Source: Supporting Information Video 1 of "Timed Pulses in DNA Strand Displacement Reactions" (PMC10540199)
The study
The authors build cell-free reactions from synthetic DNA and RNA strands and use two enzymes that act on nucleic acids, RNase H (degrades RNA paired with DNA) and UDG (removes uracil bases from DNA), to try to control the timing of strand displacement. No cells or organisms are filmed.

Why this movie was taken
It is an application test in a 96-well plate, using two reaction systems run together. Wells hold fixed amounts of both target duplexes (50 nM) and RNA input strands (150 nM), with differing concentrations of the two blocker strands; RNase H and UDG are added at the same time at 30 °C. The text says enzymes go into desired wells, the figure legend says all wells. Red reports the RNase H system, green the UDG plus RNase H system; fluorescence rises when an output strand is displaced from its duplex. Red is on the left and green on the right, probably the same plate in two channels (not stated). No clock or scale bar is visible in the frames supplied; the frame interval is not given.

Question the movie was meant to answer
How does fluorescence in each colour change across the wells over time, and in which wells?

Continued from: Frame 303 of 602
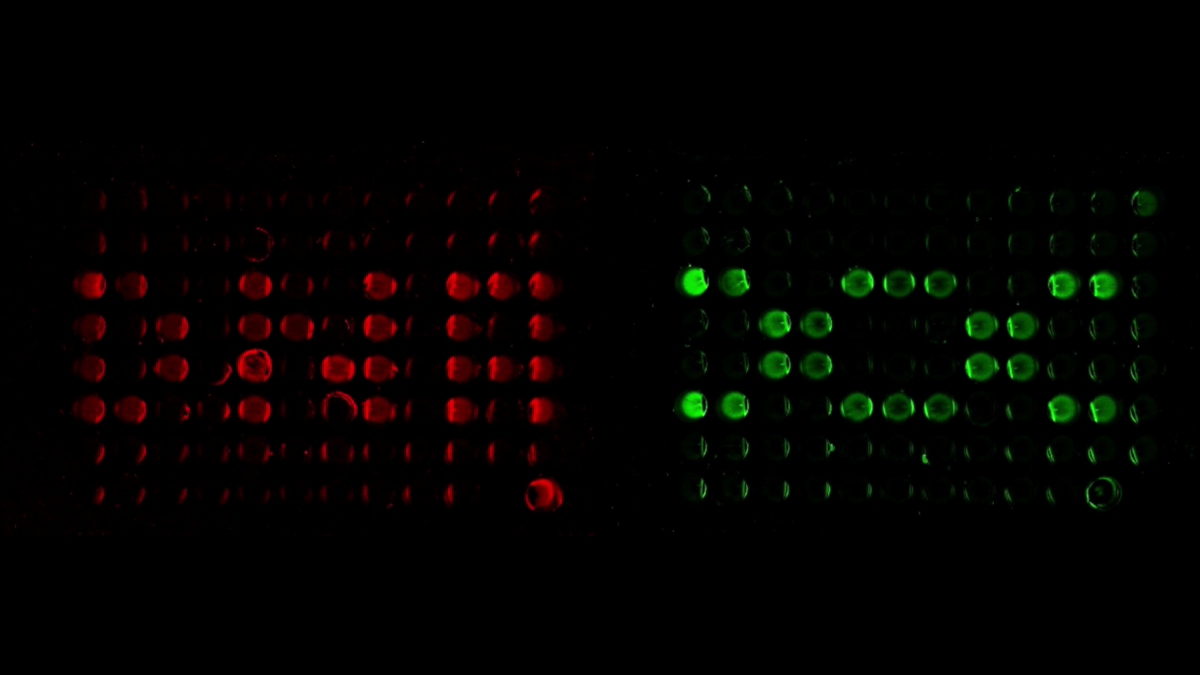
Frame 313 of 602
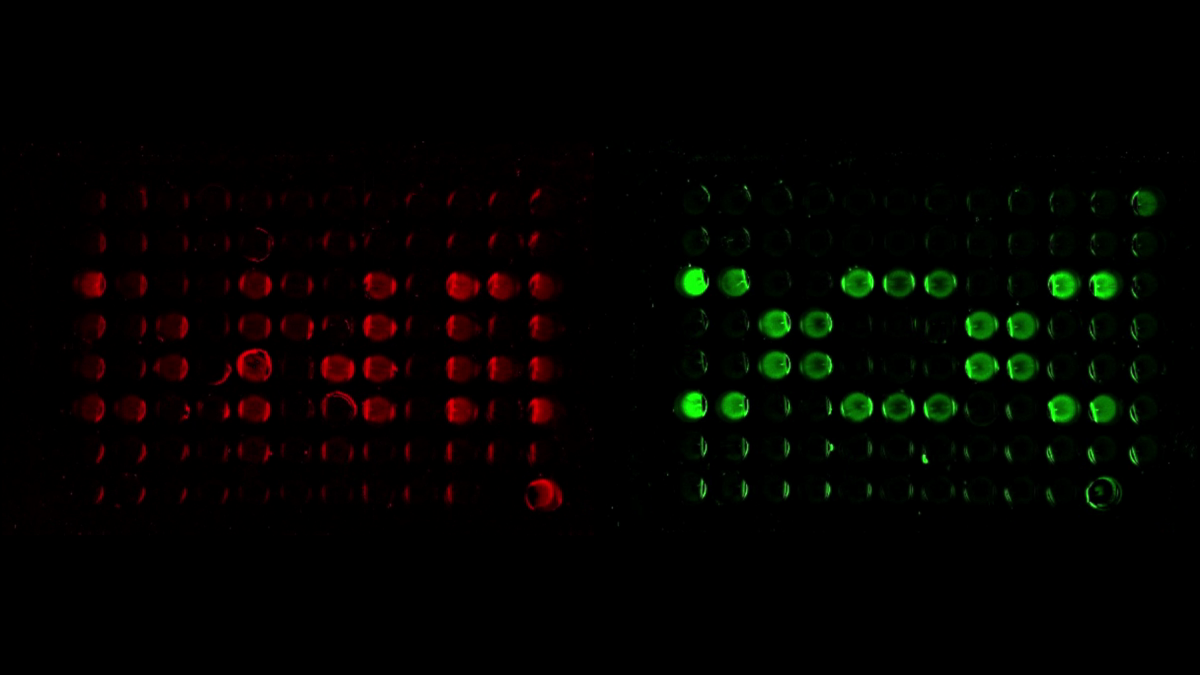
The RNase H system is reversing letter by letter, while UDG plus RNase H still holds more displaced output than before. The "D", which fired first, is the most depleted: the third-row well of column two and rows four and five of column one are down to about a third or less of their earlier brightness. The "N" is mixed, with the fourth-row wells of columns five and six strongly reduced and column eight holding. The "A" keeps most, but unevenly: rows three and six of column ten and the lowest well of column twelve gain, while other column-twelve wells fall. RNase H is probably cutting RNA input on the target DNA, letting output rebind. The order broadly follows first on, first off, with well-to-well differences in the reserve of free input.

UDG plus RNase H gains about a third in many middle and right-hand wells, and column one reaches the top of the display range, so its further rise cannot be seen. Wall glare brightens in this channel too, so imaging probably contributes. Very faint RNase H signal also appears in columns five and seven of the seventh row, perhaps leak, perhaps background.

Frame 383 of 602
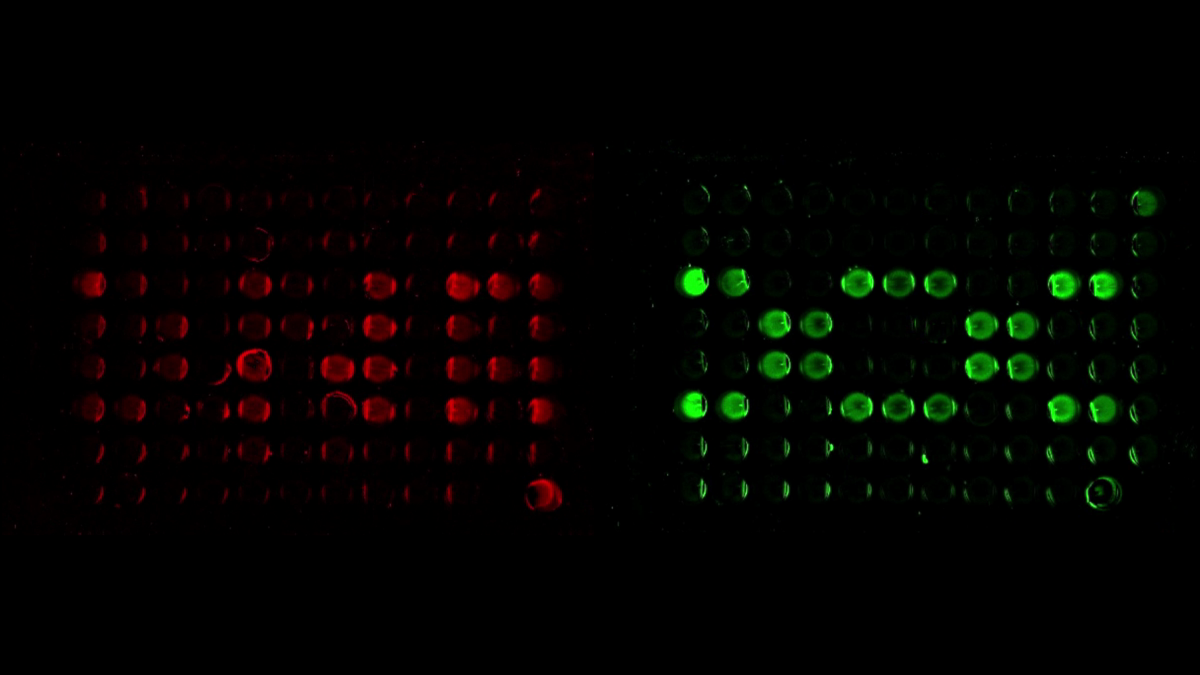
The reactions cannot be followed over most of this stretch, because one picture is held with every well unchanged. Before the hold, the RNase H wells that were already fading lose a little more, including column two, column three and rows four and five of column one, while the brightest wells of the "A" keep their signal. That well-specific pattern still fits RNase H cutting RNA input on target DNA and letting output rebind. The stop says nothing about enzyme exhaustion or substrate loss, since no new time point is shown.

UDG plus RNase H ends slightly brighter than it began, with its helix complete and column one at the top of the display range. Its output is therefore still displaced, but whether displacement has finished cannot be judged. The stray top well of column twelve gains slightly along with it. In the last frame most filled wells dim a little in both systems, too little to interpret.

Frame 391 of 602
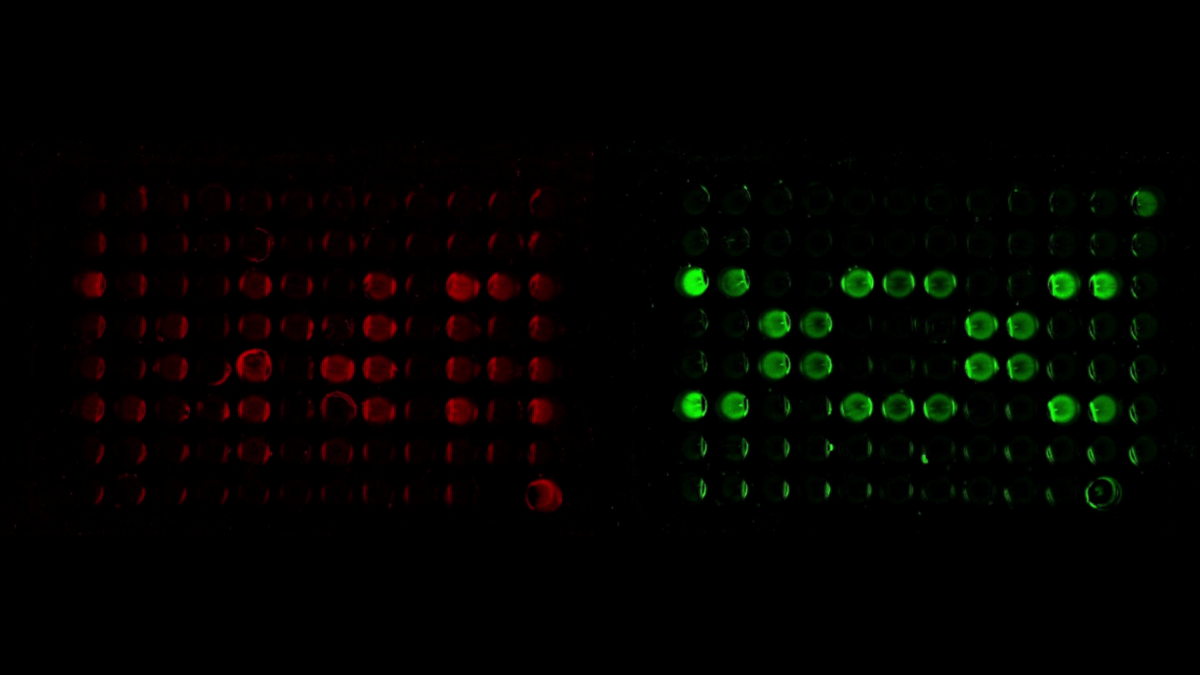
Both systems now lose signal, but for the UDG plus RNase H system this is not good evidence of chemistry. All its filled wells dim by a similar small fraction, roughly a tenth, and wall glare in silent rows dims at least as much, so lower exposure or display scaling explains it as well as lost input. No silent neighbour joins, and the helix pattern is unchanged.

In the RNase H system the fall is larger and less even. The lower wells of column twelve, the third-row well of column eleven and column eight lose about a quarter, including late letters that had held until now, while the third-row well of column ten and the fifth-row well of column seven lose only about a tenth. The constant corner well also loses about a fifth, so imaging accounts for much of this. The differences between wells are what suggest that reversal is spreading to the late letters, with RNase H cutting RNA input on target DNA so that output rebinds. They are still too small here to be sure.

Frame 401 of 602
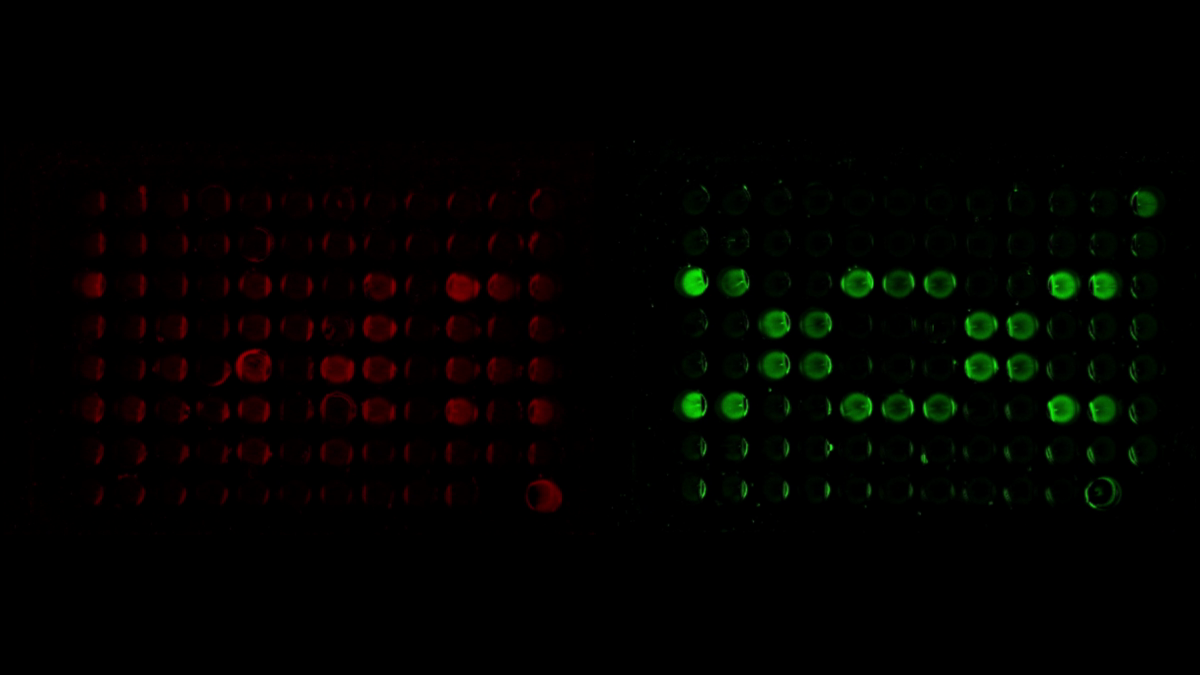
The RNase H system is now probably reversing across the late letters as well. Losses are uneven: the third-row wells of columns eleven and twelve and the sixth-row wells of columns eight and twelve drop by about a third, while the third-row well of column ten and the fifth-row well of column seven lose only about a sixth. Column one also sinks further, and what remained in columns two and three is near background. The constant corner well loses about a quarter, so imaging contributes, but it should not pick out wells this way. RNase H is probably cutting RNA input on target DNA, freeing the strand for output to rebind.

UDG plus RNase H keeps its pattern but dims by about a sixth to a quarter in nearly every well, about as much as wall glare in its silent rows. That even loss is most simply an exposure or scaling change, so real reversal is not shown. If the halves show the same wells, its RNA input faces the same RNase H, so its persistence probably reflects later release, a larger input reserve or slower cutting.

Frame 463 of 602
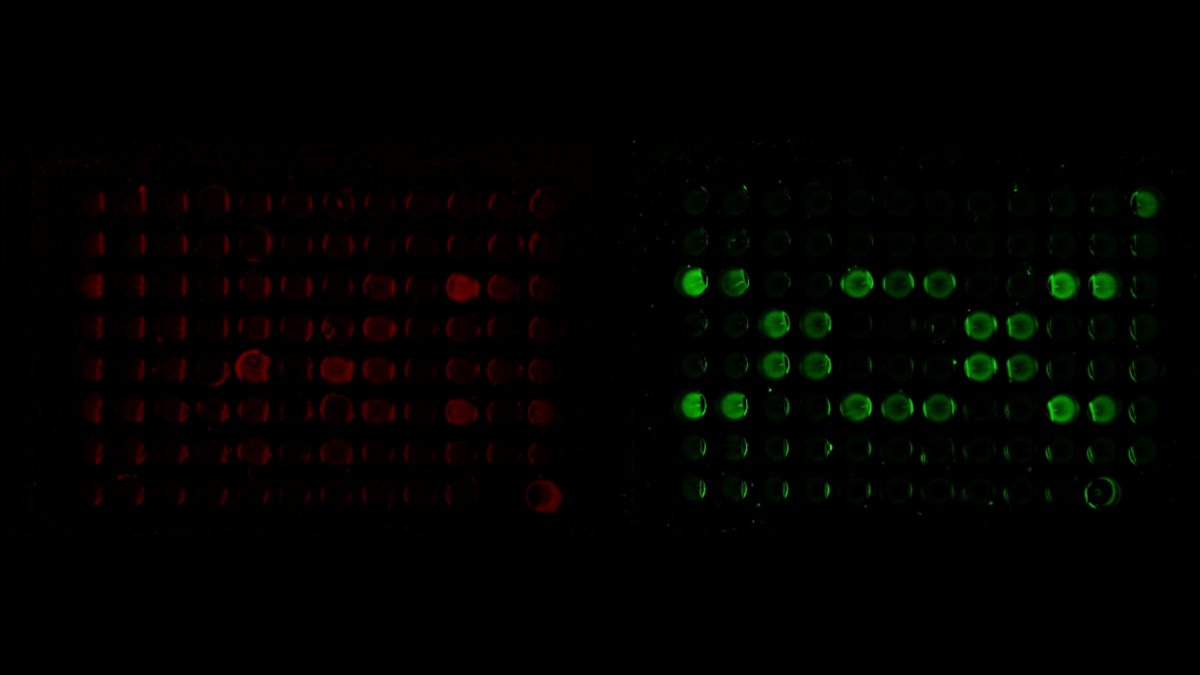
The RNase H system has reversed further, and most of its "DNA" pattern has sunk toward background. In the late letters, column twelve and the third-row well of column eleven fade by about half, and column eight by about 40 per cent. The third-row well of column ten and the fifth-row well of column seven lose only about a fifth. The constant corner well falls by about a third, so part of the dimming is imaging, but the spread between wells strengthens the case that RNase H cuts RNA input on target DNA and lets output rebind. Survivors may hold more intact input, through small differences in volume or blocker dose.

All the change comes early; after that one picture is held, so nothing can be said about whether the enzymes are still working.

UDG plus RNase H keeps its complete helix but dims by about a fifth in most wells. Wall glare in its silent rows dims as much, so lost input is not needed to explain it, and most output probably stays displaced while the other system resets. The faint seventh-row RNase H wells persist as true letters fade, so they are probably background rather than leak.

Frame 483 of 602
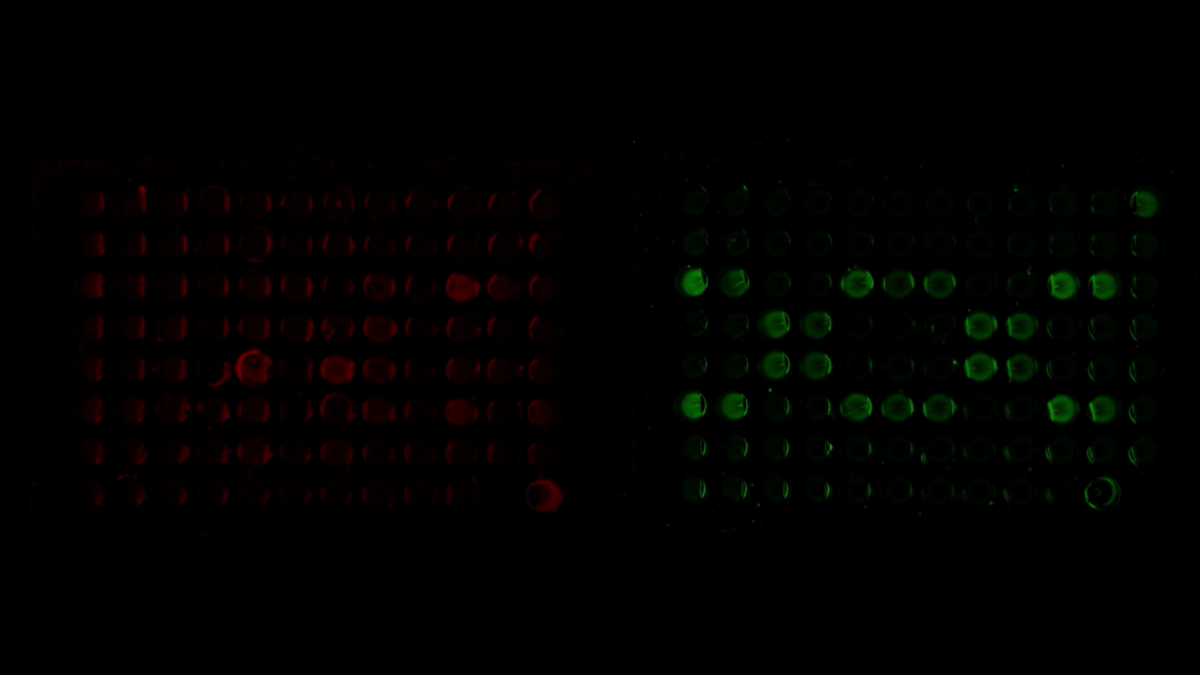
The UDG plus RNase H system may now be starting to reverse. Its helix is held unchanged at first, in a repeated picture, then every well loses signal together, by roughly a third to two-fifths by the end. Column one stays brightest, and no part of the pattern leads. If this is chemistry, RNase H is cutting RNA input on this system's targets too, so freed target strand recaptures output, as in the RNase H system but later. Wall glare in silent rows and the stray top well of column twelve also lose about a third, however, so lower exposure or scaling could account for most of it so far.

The RNase H system loses more of what was left. The third-row well of column ten, its brightest survivor, falls by about a third, whereas the constant corner well barely changes, so here the loss is probably real output rebinding. The fifth-row well of column seven falls less, by about a fifth. No silent well turns on in either system, so no fresh release of input is visible.

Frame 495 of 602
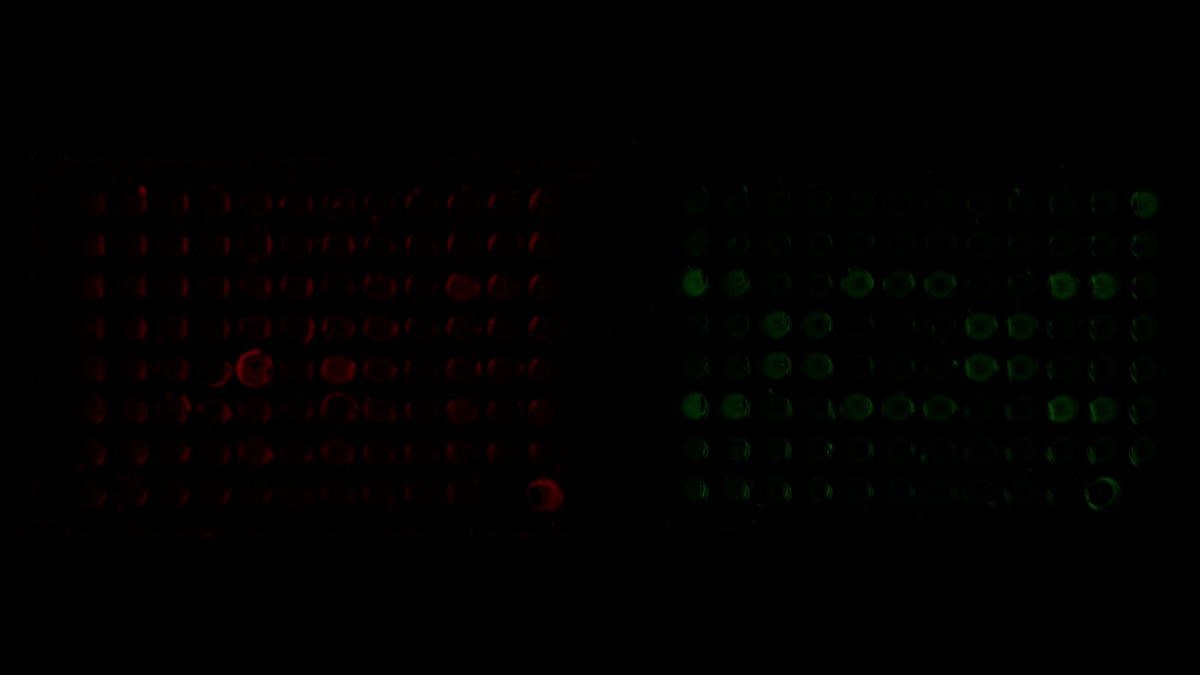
The UDG plus RNase H system is now losing signal throughout its helix by more than imaging explains, which makes reversal likely. Every filled well falls by about 60 per cent, while wall glare in silent rows falls by about a third. RNase H is probably cutting RNA input on these targets, letting freed target strand recapture output. Column one stays brightest and keeps its lead over columns ten and eleven, so no well is seen resetting ahead of the others. That evenness is not evidence of synchronous chemistry, because every well fades by the same fraction per frame, as in a cross-fade between two pictures.

The stray top well of column twelve falls by only about half, so it does not behave quite like a helix well.

In the RNase H system, the third-row well of column ten falls by more than half while the constant corner well holds, so its last displaced output is probably being recaptured. The fifth-row well of column seven holds better, as a little surviving input or static background would. Neither system shows new displacement.

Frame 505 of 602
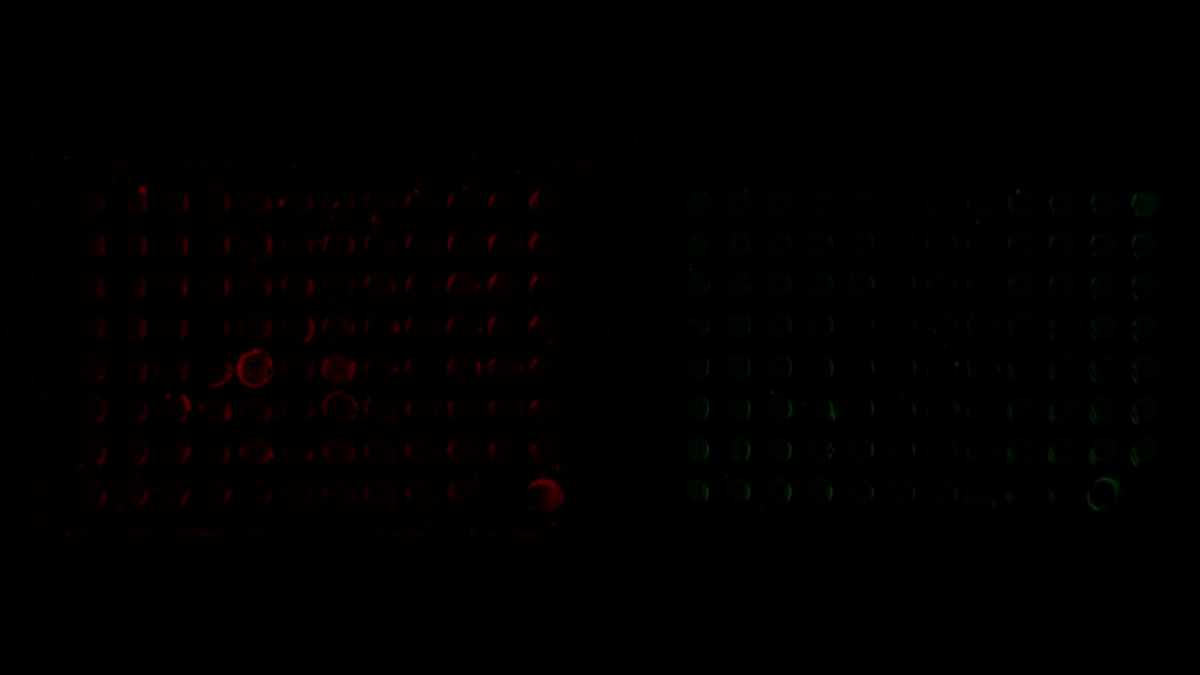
The UDG plus RNase H system has now reset: its helix pattern disappears, with output probably recaptured by target DNA after RNase H cut the RNA input. All helix wells reach the level of their silent neighbours, whereas wall glare in silent rows keeps about two-thirds of its brightness, so a gain change or bleaching alone cannot explain the loss. All wells fade in step, as between two pictures, so which wells reset first, and how fast, is unresolved. The stray top well of column twelve also fades, but keeps a weak fill.

In the RNase H system, the third-row well of column ten loses its last fill, so its letters are gone too. The fifth-row wells of columns five and seven stay faintly visible, about as bright as the constant corner well, so their remaining signal is probably mostly static background rather than surviving input. Both systems have thus given a transient pulse, with duplexes probably re-formed but input spent.

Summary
In this cell-free system, an RNA input invades a target duplex and displaces an output strand, raising fluorescence. Blockers presumably prevent this, by holding either the input or its landing site on the target, until RNase H (RNA in hybrids) or UDG (uracil bases) removes them. The movie is in effect six pictures joined by cross-fades (held at about frames 21–83, 145–191, 225–285, 319–381, 415–475 and 507–581), so the chemistry has six time points, without known spacing. First, both systems are silent. Second, columns one and two have fired in both systems, and column three of UDG plus RNase H has begun. Third, RNase H wells spell "DNA" and UDG plus RNase H wells trace two wavy lines, still weak beyond column four. Fourth, UDG plus RNase H is brightest, while the RNase H system is already reversing, most in the "D". Fifth, most letters are near background; the helix remains, dimmer by about as much as wall glare. Sixth, both patterns are gone, probably because RNase H cut input on the targets and output rebound.

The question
Fluorescence rises, persists, then falls, giving one transient pulse per system. In the middle four rows, RNase H wells form a D (columns one to three), N (five to eight) and A (ten to twelve). UDG plus RNase H wells occupy columns one, two, five to seven, ten and eleven of rows three and six, and columns three, four, eight and nine of rows four and five. UDG plus RNase H peaks and resets one or more pictures later than most RNase H wells. Rates, exact delays and order within a fade cannot be read, and exposure or display scaling changes between pictures. The cause is answered only partly: blocker doses per well and real times are missing, no enzyme-free wells are identified, and the halves may not show identical wells.

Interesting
First, the RNase H letters reset roughly in the order they fired. Between the third and fourth pictures the D keeps about 40 per cent of its summed signal, the N about 70 and the A about 80. Low blocker may release input early and so expose it to RNase H early. I am fairly sure of the order, less of the cause. Varying blocker, input and RNase H separately, with timestamps, would test it.

Second, reset is uneven within letters: in the fourth picture rows four and five of column one are nearly dark while row three remains bright, and in column ten rows three and six rise while rows four and five fall. Remaining input, volume, lighting or local enzyme activity may differ. Replicate wells, and RNase-H-resistant inputs that should abolish reset, would test it; adding fresh RNA to reset wells would show whether duplexes truly re-formed.

Third, the top well of column twelve fills in the UDG plus RNase H channel in the fourth picture, outside the pattern, and stays weakly lit at the end. It could be leak, misloading or an undeclared control; I am unsure. Gel analysis of that well and repeats without input or UDG would distinguish these.

